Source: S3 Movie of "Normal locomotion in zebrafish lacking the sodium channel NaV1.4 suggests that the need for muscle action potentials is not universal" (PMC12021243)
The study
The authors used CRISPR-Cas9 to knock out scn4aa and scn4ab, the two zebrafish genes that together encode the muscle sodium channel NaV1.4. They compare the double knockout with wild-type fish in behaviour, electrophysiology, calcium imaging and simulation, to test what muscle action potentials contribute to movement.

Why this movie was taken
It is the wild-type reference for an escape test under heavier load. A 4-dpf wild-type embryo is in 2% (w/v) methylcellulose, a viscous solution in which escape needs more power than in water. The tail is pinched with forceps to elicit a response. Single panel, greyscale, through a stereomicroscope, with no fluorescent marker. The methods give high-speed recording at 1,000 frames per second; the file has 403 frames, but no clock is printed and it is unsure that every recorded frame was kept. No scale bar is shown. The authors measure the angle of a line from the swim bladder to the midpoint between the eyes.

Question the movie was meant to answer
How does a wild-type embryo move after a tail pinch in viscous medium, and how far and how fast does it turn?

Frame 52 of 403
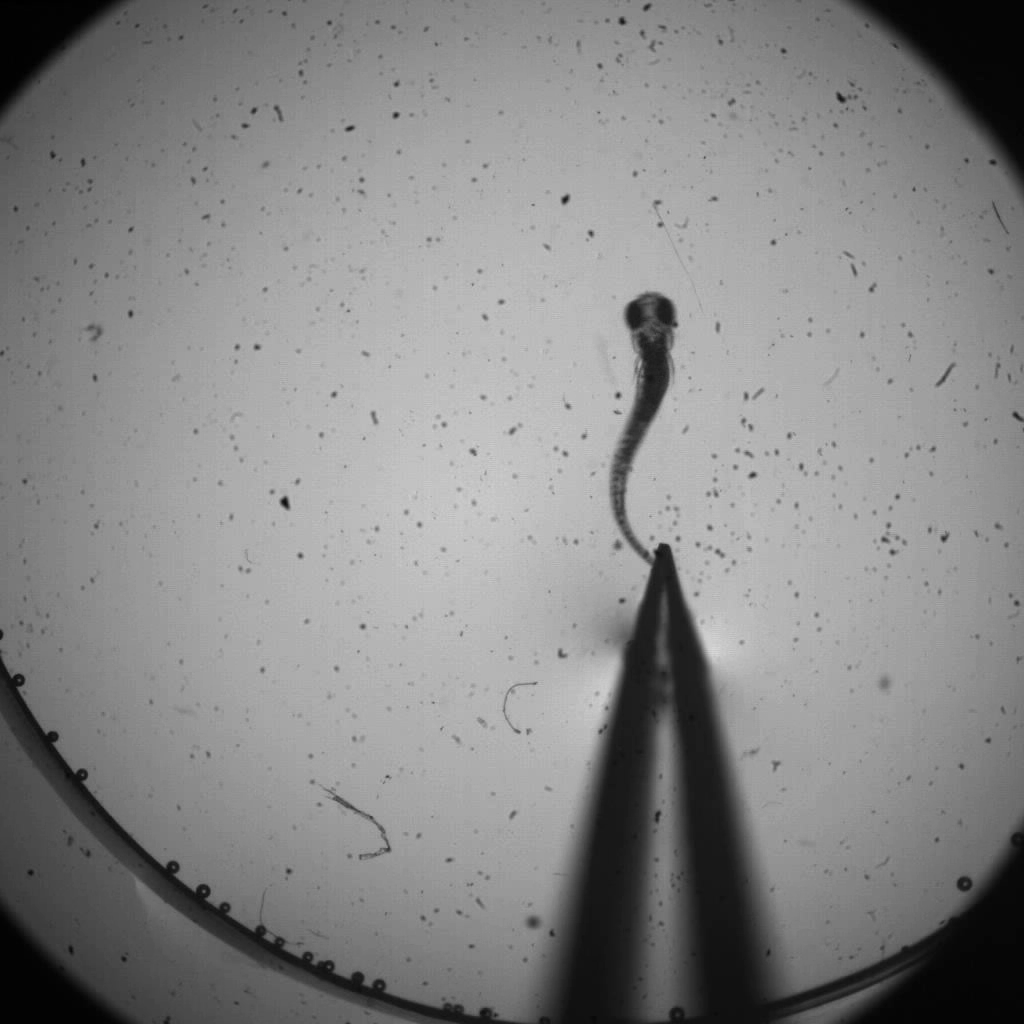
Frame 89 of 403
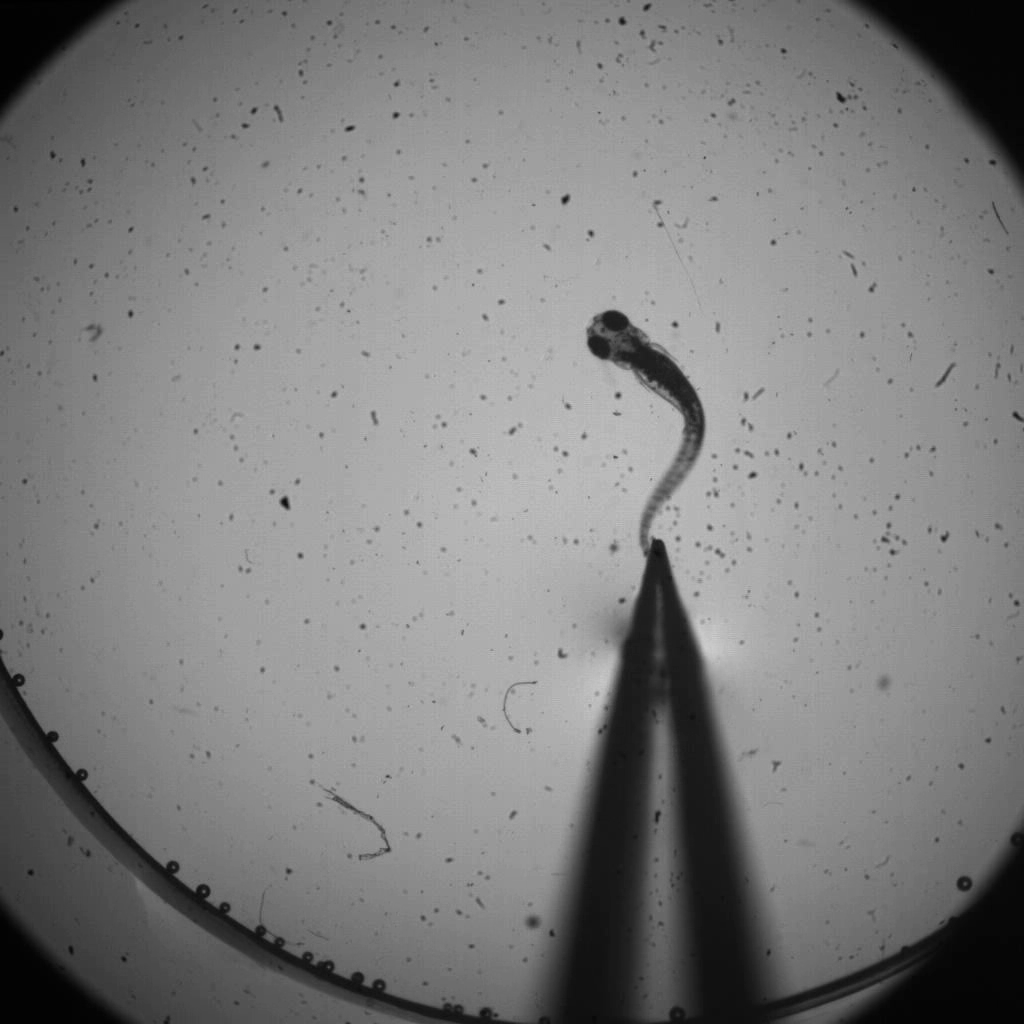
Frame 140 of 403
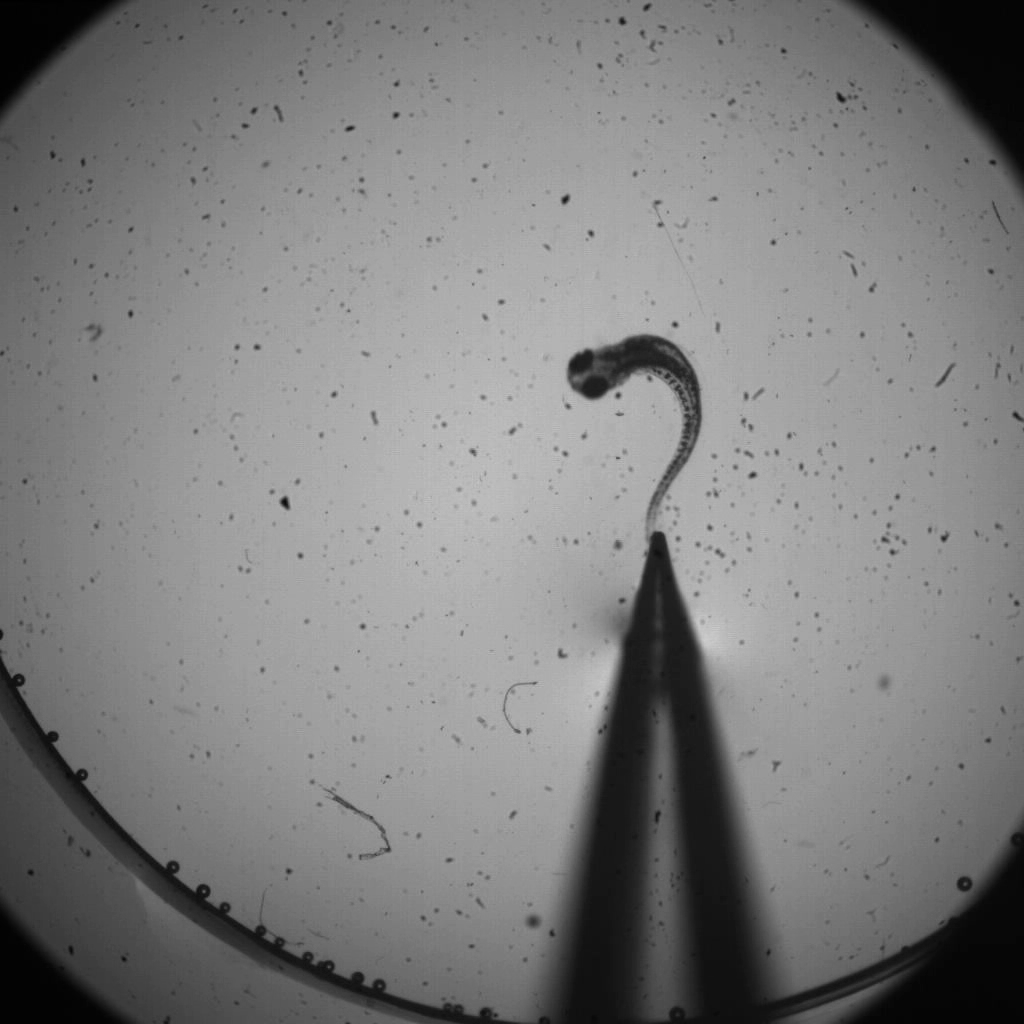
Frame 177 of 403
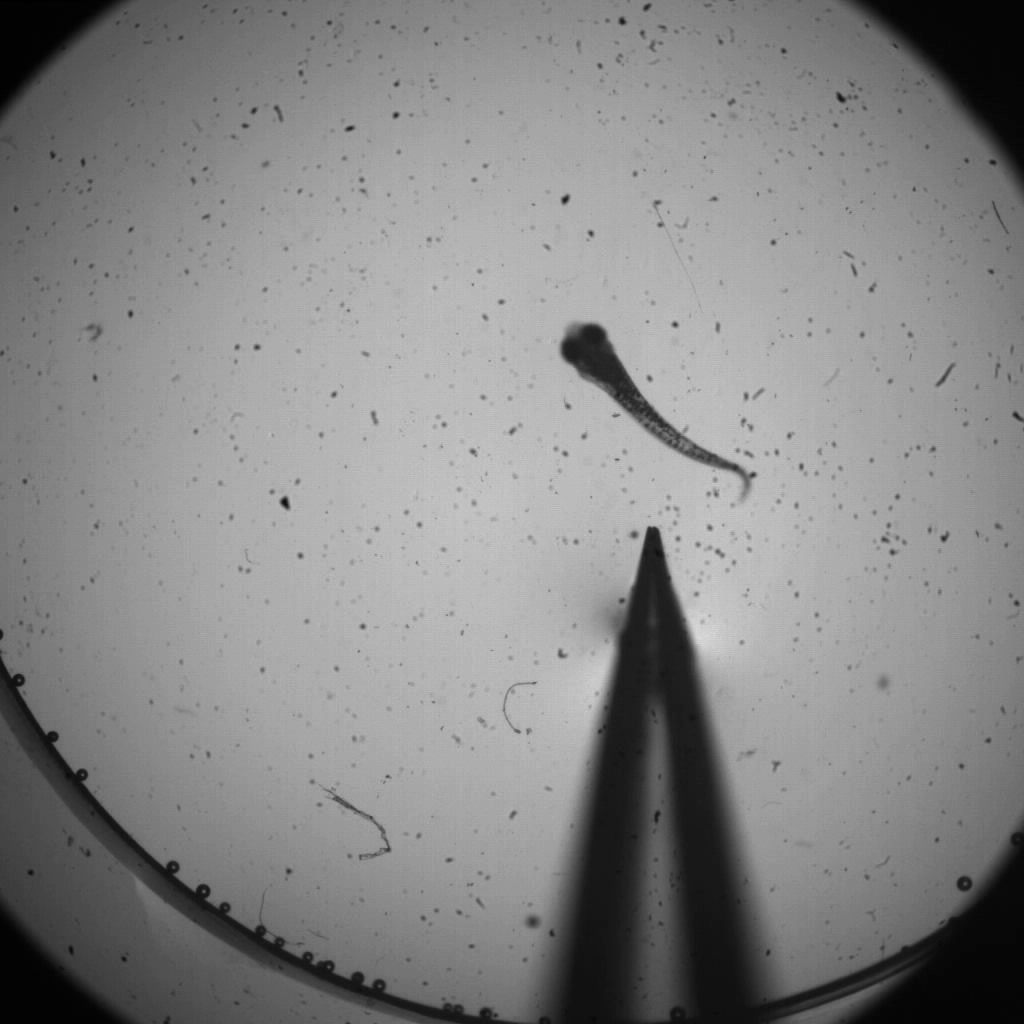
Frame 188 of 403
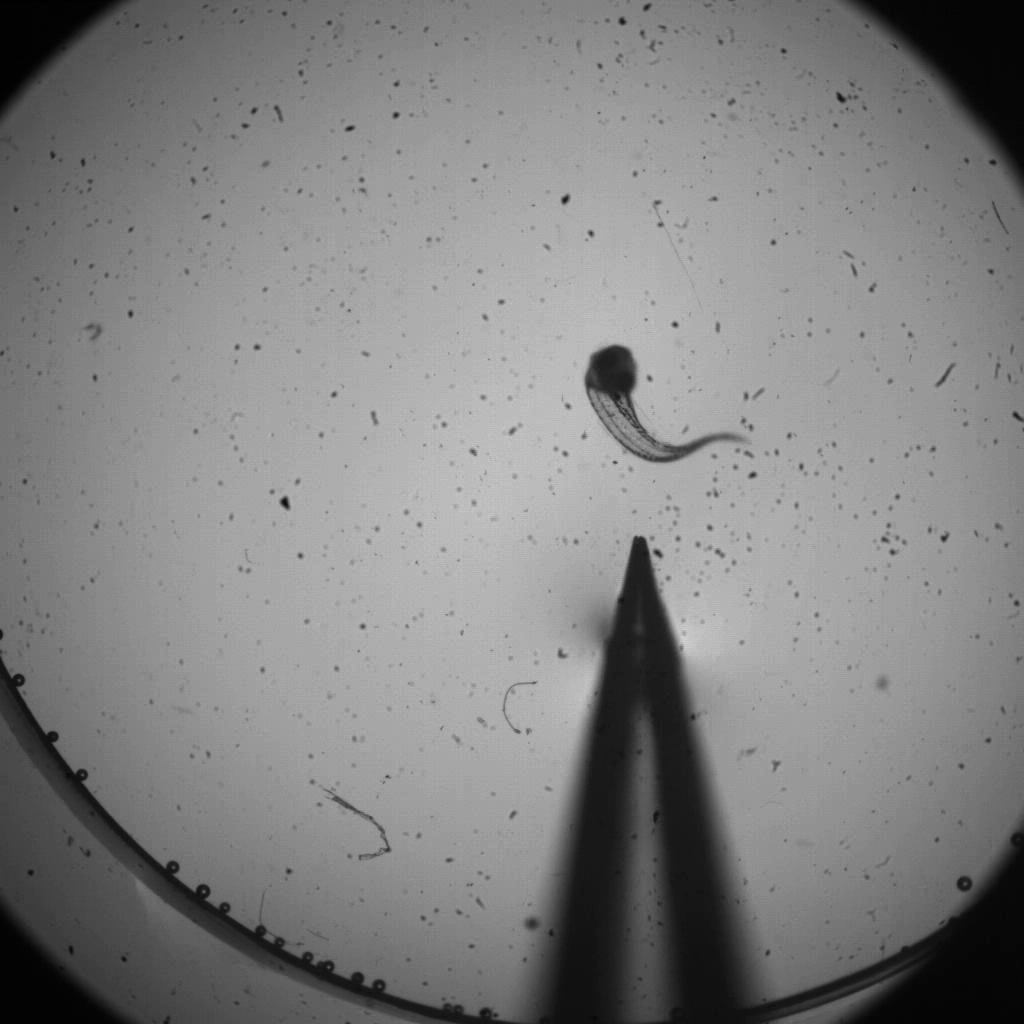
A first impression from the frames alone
Two regimes: held strokes stretch in time as they widen at nearly constant mean speed; free strokes shrink at a fixed period. Seen in frames, using the angles in the notes: successive held swings of about 66, 81, 84 and 88° take about 11, 13, 14 and 15 ms, so mean head speed stays near 6° per ms while amplitude and duration grow together. The main free turn (about 117° in 17 ms) and the swing at release (about 80° in 12 ms) also average near 7° per ms. Later free swings fall from about 57° to 20° at a nearly fixed 8-9 ms, so speed falls instead. Inference: large strokes may run at a ceiling set by fibre shortening speed or by viscous load, so duration follows amplitude. Small strokes may instead be timed by the spinal circuit, with size set by recruitment. A mean-speed ceiling could be a more useful wild-type measure than peak turning rate, because the knockout might change the ceiling without changing the rhythm.

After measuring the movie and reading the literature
Bigger held strokes take longer; free strokes don't
In one wild-type zebrafish larva in a thick solution, five head swings made while the tail was held took longer as they grew, at about 6 degrees per millisecond, while fourteen later free swings all took about 9 milliseconds whatever their size; in one mutant larva the first pattern lasted only five swings.

A larva held by its tail in methylcellulose must push its body sideways through a thick fluid. The first reader saw its head swings grow wider and longer together, while later free swings shrank at a fixed beat. In this one fish that is right. Tracking gives five held swings of 54 to 89° lasting 8.9 to 15.2 frames; 5 of 5 have a mean speed of 5.8-6.6° per frame. After frame 270, 14 of 14 free swings last 8.1-10.1 frames while falling from 57° to 25°. Measuring further along the body or smoothing more does not alter this. The quoted release swing fails: the fish is rolling.

The cause is untested. Separating size from order needs wild-type held swings that do not grow steadily, and there are none: size and order rise together in all five. The only film that separates them, the knockout, speaks against a lasting size rule. Its first five held swings run at 5.8-7.6° per frame; the other seven of twelve, of similar size, take 14-27 frames with pauses at the extremes and fall to 2.8-5.3. Order predicts duration better than size.

Holding may not be what divides the two patterns. The smallest held swing matches the largest late free beats. One bent line, flat at about 9 frames and then rising at about 6° per frame, fits slightly better than separate held and free lines. Yet, fitted without the two intermediate free turns, it misses both by 2-3 frames.

The speed limit is not the fibres' own top speed: 9 of 9 swings in water, in one wild-type and one knockout larva, run faster, at 7-17° per frame. Load is a likely brake, in line with larvae that keep power constant and beat more slowly as viscosity rises. Progressive slowing of the rhythm is nearly as likely, and both may act. A fixed beat with variable force is already known in free larvae. The bending wave runs from mid-trunk toward the tail in both held fish, which argues against a reversed struggling pattern.

Mean swing speed also mixes movement with pauses, so it is a poor measure for comparing genotypes. One fish per genotype shows no genotype effect.

The source paper plots about 50 ms of neck angle in S3 Fig B but never relates size to duration, and its fish show speeds of roughly 6-12° per ms by eye. What remains new is a stroke-by-stroke relation in one held larva: real, modest, and of a known kind.

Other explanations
1. Progressive slowing of the rhythm while held, with size following (about 40%; may act together with load). FOR: in the knockout duration follows order (rho 0.80, 12 swings) better than amplitude (rho 0.46) and keeps rising after size falls. The wave stretches with the cycle: lag from 0.38 to 0.68 body length 8 frames held, 6 free, about 0.3 of a cycle in each. AGAINST: shown in one knockout only; its long swings contain pauses at the extremes while peak speed stays 7-12°/frame, so part of the lengthening is waiting, not slow movement. 2. Mechanical effect of the clamped tail (about 10%). FOR: the pattern is cleanest when held. AGAINST: the free 115° turn also takes 16.5 frames. 3. Fibre shortening-speed ceiling independent of load (under 5%): contradicted by 9 of 9 water swings. 4. Struggling programme (under 5%): waves run head to tail behind 0.38 body length in both held fish; lags in front of that point were inconsistent (WT held +2 and -4) and not used. 5. Tracking, roll or dropped-frame artefact (under 3% for swings used): robust to reference length and smoothing.

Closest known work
Nearest: PMC11930232 (opened): zebrafish larval escapes in rising viscosity; beat frequency falls, curvature amplitude constant, mechanical power maximal and stable. Same: load lengthens beats under a power limit. Differs: compares viscosities over six bends in free fish. What is left as new is only the stroke-by-stroke amplitude-duration relation at one viscosity under tail hold, in one WT fish. PMC7481021 (opened): larvae control half-beats by bending moment and duration; medium- and high-effort beats have similar durations and differ mainly in moment. Same: size scaled at fixed duration, which already covers the free phase. Differs: no viscous medium or hold. PMC6744451 (abstract only): separate spinal V2a types for timing and amplitude. PMC8970435 (abstract only): frequency and amplitude as separate motor outputs.

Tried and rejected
First two head trackers locked on one eye or flipped by 180°; replaced by a tracker with continuity and a nose-anchored eye zone, overlaid on frames. Whole-body midlines failed near the blurred forceps in late frames and were used only for wave direction. Swings in about frames 94-245 rejected for rolls. Amplitude rule over all knockout swings: rejected (rho 0.46; 7 of 12 too slow). Bent line as a predictor of the two free turns: failed, 2 of 2 missed by about 2-3 frames. Fibre speed ceiling: rejected by water movies. Adult S9 not tracked (scale, reflections, few swings). Searches found no open paper with a single-stroke amplitude-duration plot in a viscous medium.

